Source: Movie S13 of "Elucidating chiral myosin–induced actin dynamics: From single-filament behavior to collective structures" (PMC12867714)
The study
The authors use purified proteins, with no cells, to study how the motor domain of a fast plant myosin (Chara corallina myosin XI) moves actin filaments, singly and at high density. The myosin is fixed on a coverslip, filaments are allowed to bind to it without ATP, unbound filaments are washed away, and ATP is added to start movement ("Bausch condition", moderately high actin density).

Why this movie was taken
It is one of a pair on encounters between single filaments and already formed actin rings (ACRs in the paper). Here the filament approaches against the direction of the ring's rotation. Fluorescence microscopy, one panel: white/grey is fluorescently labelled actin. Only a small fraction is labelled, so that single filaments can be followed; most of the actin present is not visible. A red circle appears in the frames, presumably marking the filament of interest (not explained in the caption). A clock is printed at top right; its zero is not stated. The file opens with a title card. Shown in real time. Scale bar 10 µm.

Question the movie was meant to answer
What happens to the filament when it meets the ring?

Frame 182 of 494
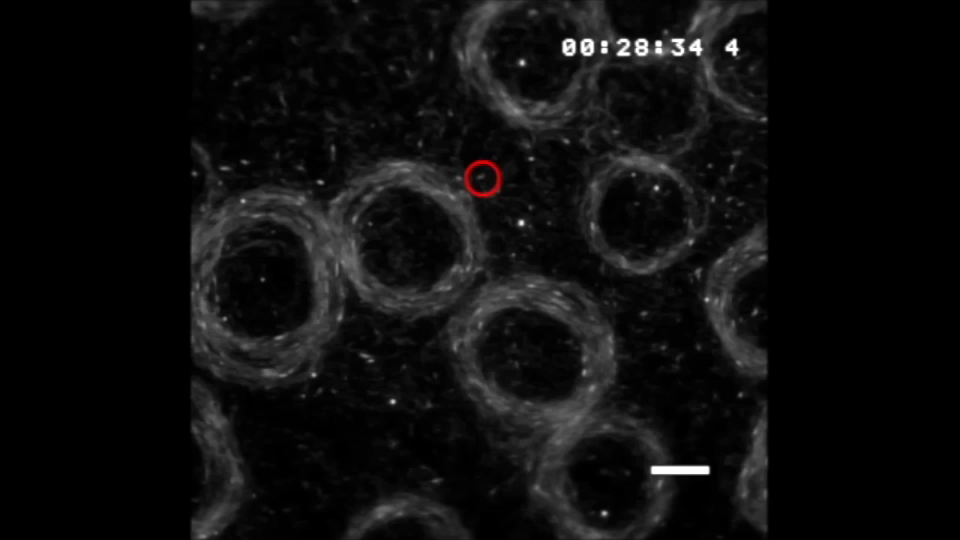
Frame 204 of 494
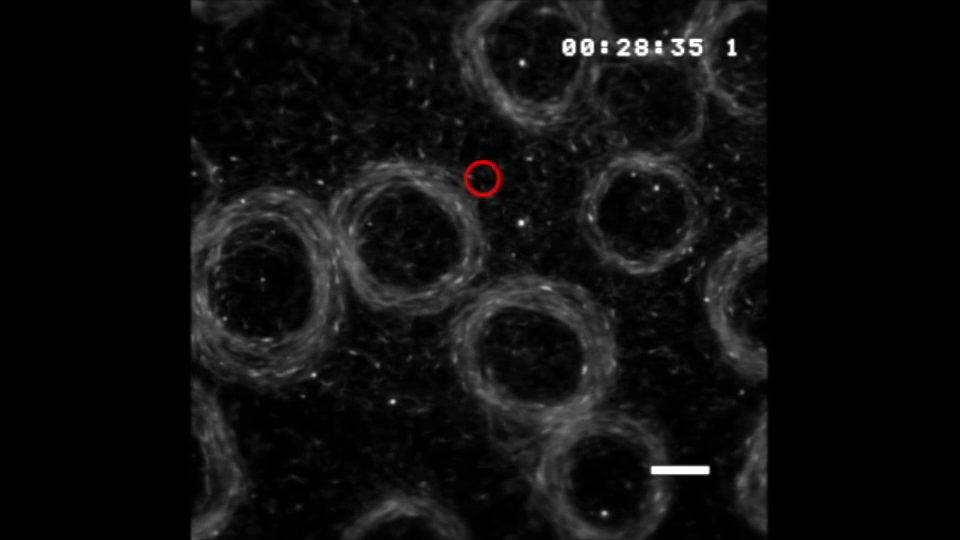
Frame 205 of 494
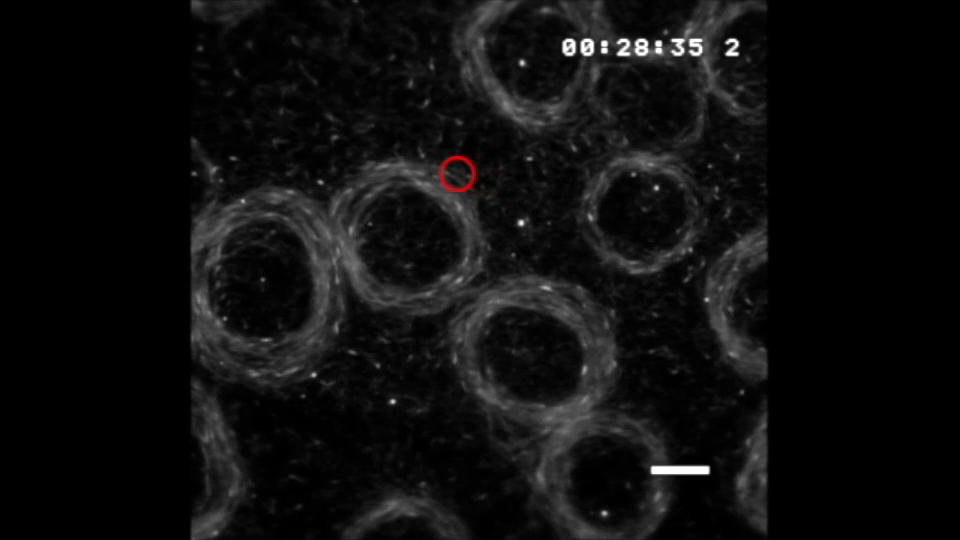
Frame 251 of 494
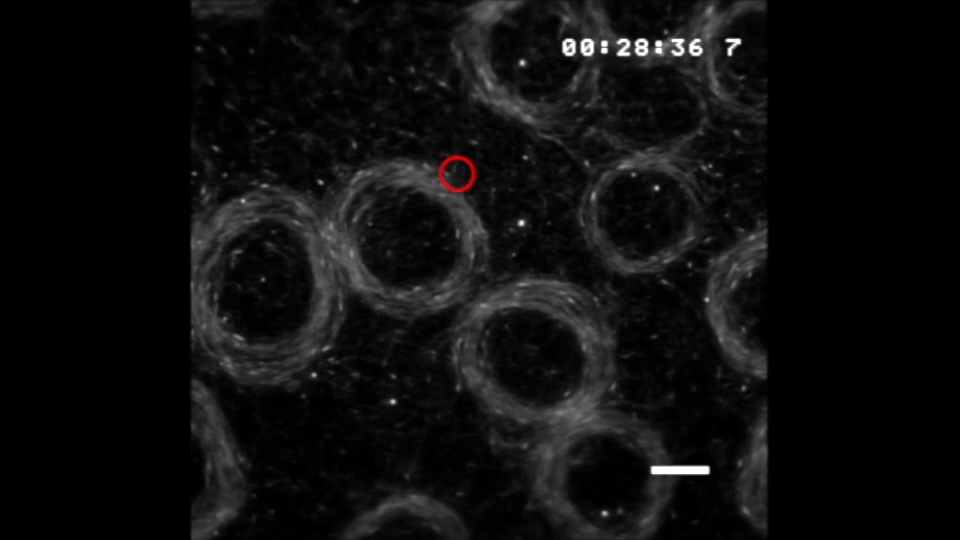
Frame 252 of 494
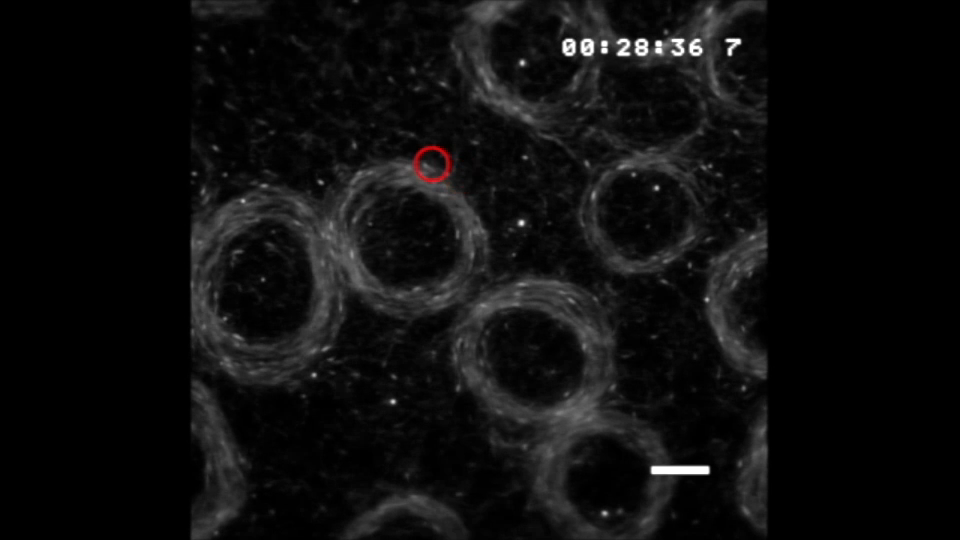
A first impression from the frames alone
A rotating ring carries counter-running filaments at its outer margin. Seen: the marked filament and at least two labelled filaments ahead of it run counterclockwise along the rim at about 3 µm/s. Labelled actin in the ring's lower part, and at least two oncoming segments on this rim, run clockwise. The marked filament is not reversed, buckled or measurably slowed. The ring is therefore not a purely one-way stream, at least at its edge. Inference: the edge may act as a two-way lane, because side-by-side contacts between antiparallel filaments cost little and each filament is driven by its own motors. Hidden unlabelled actin could also be running counterclockwise there. A related caption by the authors reportedly mentions a minority of such filaments, so the new point would be their location at the outer edge.

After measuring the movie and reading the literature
Counter-running filaments occur throughout rotating actin rings
A minority of filaments run against the rotation of these actin rings, as the authors already reported; in the marked ring 17 of 25 such tracks lay in the inner two thirds of the band, so its outer margin is not a special counter-lane.

These rings of actin, driven by Chara myosin, rotate clockwise but are not one-way streams. The first reader proposed that their outer margin acts as a two-way lane. One test this needs, following edge filaments from entry to exit, was not achieved. The radial test went against the idea in the marked ring and split between movies.

Counter-running is real: 259 of 1517 band tracks over 14 rings in three movies ran counterclockwise. In the marked ring, synthetic filaments were recovered 57 of 62 times without a clear bias, shuffled frames gave no tracks, and reversing time flipped the counts. The one marked filament slides along the rim at 2.6-2.8 µm/s, dips less than 1 µm inside the edge and then departs, more slowly at the end. It was followed only in pieces.

In the marked ring, counterclockwise tracks were 8 of 33 in the inner third, 9 of 35 in the middle and 8 of 48 in the outer third. The longest stayed mid-band for the whole 10.4 s, covering 26 µm. That meets the reader's own refutation for this ring.

Other results speak for the edge. Across five rings of this movie the counterclockwise share rises outward (P < 0.0002), as it does in Movie S11, but not in S12. The last micrometre is enriched in S11 (41/114 against 63/441) and S13 (25/89 against 52/354), not S12 (15/117 against 61/395). Seven of 13 long counter-tracks in S13 and four of six in S11 lie in the outer quarter, none of six in S12. One micrometre further in, no movie shows a significant excess. Background filaments aligned by the rim, or chiral steering outward, could each explain the edge signal; neither was tested. Speeds of the two directions match in S13, while S12 counter-runners were slower at the edge.

The source paper, PMC12867714, already reports the core finding: 11% counterclockwise filaments in seven rings, fixed lanes, and oncoming filaments 80% repelled and 10% incorporated counterclockwise. Fig. 3E draws counterclockwise paths at inner, middle and outer radii, and Fig. 3G shows the circled filament travelling along the rim. 'Repelled' in this movie covers a glancing slide of several seconds.

What is left as new is small: radial counts with no consistent rule. Only long whole-filament tracks would settle whether some rings hold counter-runners at their edge.

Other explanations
1. A true outer-margin lane (the reader's inference), about 20% in some rings. For: last µm in S11 and S13, and the long edge tracks above. Against: absent in the marked ring and in S12. Not shown: that such tracks stay rather than pass.

2. Chiral sorting: CW-turning filaments moving CCW should steer outward. Inference only, about 15% as a contributor; can coexist with rival 1. For: the inner edge is lowest in CCW in S13 (0.12) and low in S11 (0.06-0.08). Against: no trend in S12 (P = 0.64); median radial drift of in-band CCW tracks is small and inconsistent (-0.15 to +0.25 µm/s).

3. Tracking or identity-swap artefact, under 5% for existence. Against: controls in a check and crossing lines in a check. S11 is less clean: shuffled frames left 5-8 tracks per ring in total, reversed counts flip as expected, and no injection was run in S11 or S12.

4. Neighbouring rings' CW flow read as CCW at contacts: real at the left contact. Contact angles were masked, imperfectly beyond the edge.

5. Edge placement: S11 has a bright background, so its last µm may include background. The layer 1 µm further in was tested; other edge definitions were not.

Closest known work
Nearest: PMC12867714 (source, opened). Same phenomenon, counted at 11% CCW, drawn at several radii, attributed to incorporated oncoming filaments. Left as new: only radial counts and matched speeds, with no consistent radial rule.

PMC10709145 (FtsZ filaments, opened by passages): curved active filaments forming chiral rotating rings; collisions scored parallel or antiparallel; cites in vivo Z-ring filaments moving in the same or opposite direction. Different protein; no edge lane in the passages read.

PMC7749307 (opened by passages): polar waves and nematic lanes in a model of actomyosin-like agents. Not rings, not chiral.

Fascin/myosin II rings and dynein vortices with both directions are cited in the source's Discussion; those papers were not opened.

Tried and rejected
- Outer margin as the special place in the marked ring: rejected, 8/48 outer against 8/33 inner and 9/35 middle.
- Pooled outward trend as a general rule: rejected, present in S13 and S11 but not S12 (P = 0.64).
- Slowing of counter-runners: not seen in S13. In S12 CCW is slower in the last µm (1.81 against 2.21 µm/s, 15 CCW tracks).
- Equal persistence: not general. In S11 CCW tracks are shorter inside the band (median arc 1.9 against 3.6 µm); in S13 they are not (3.4 against 2.8).
- Duplicate frames or false links in S13: rejected.
- Continuous track of the marked filament: not obtained.
- Entry-to-exit tracking of edge counter-runners: not run.
- Literature searches for edge counter-lanes: nothing closer.

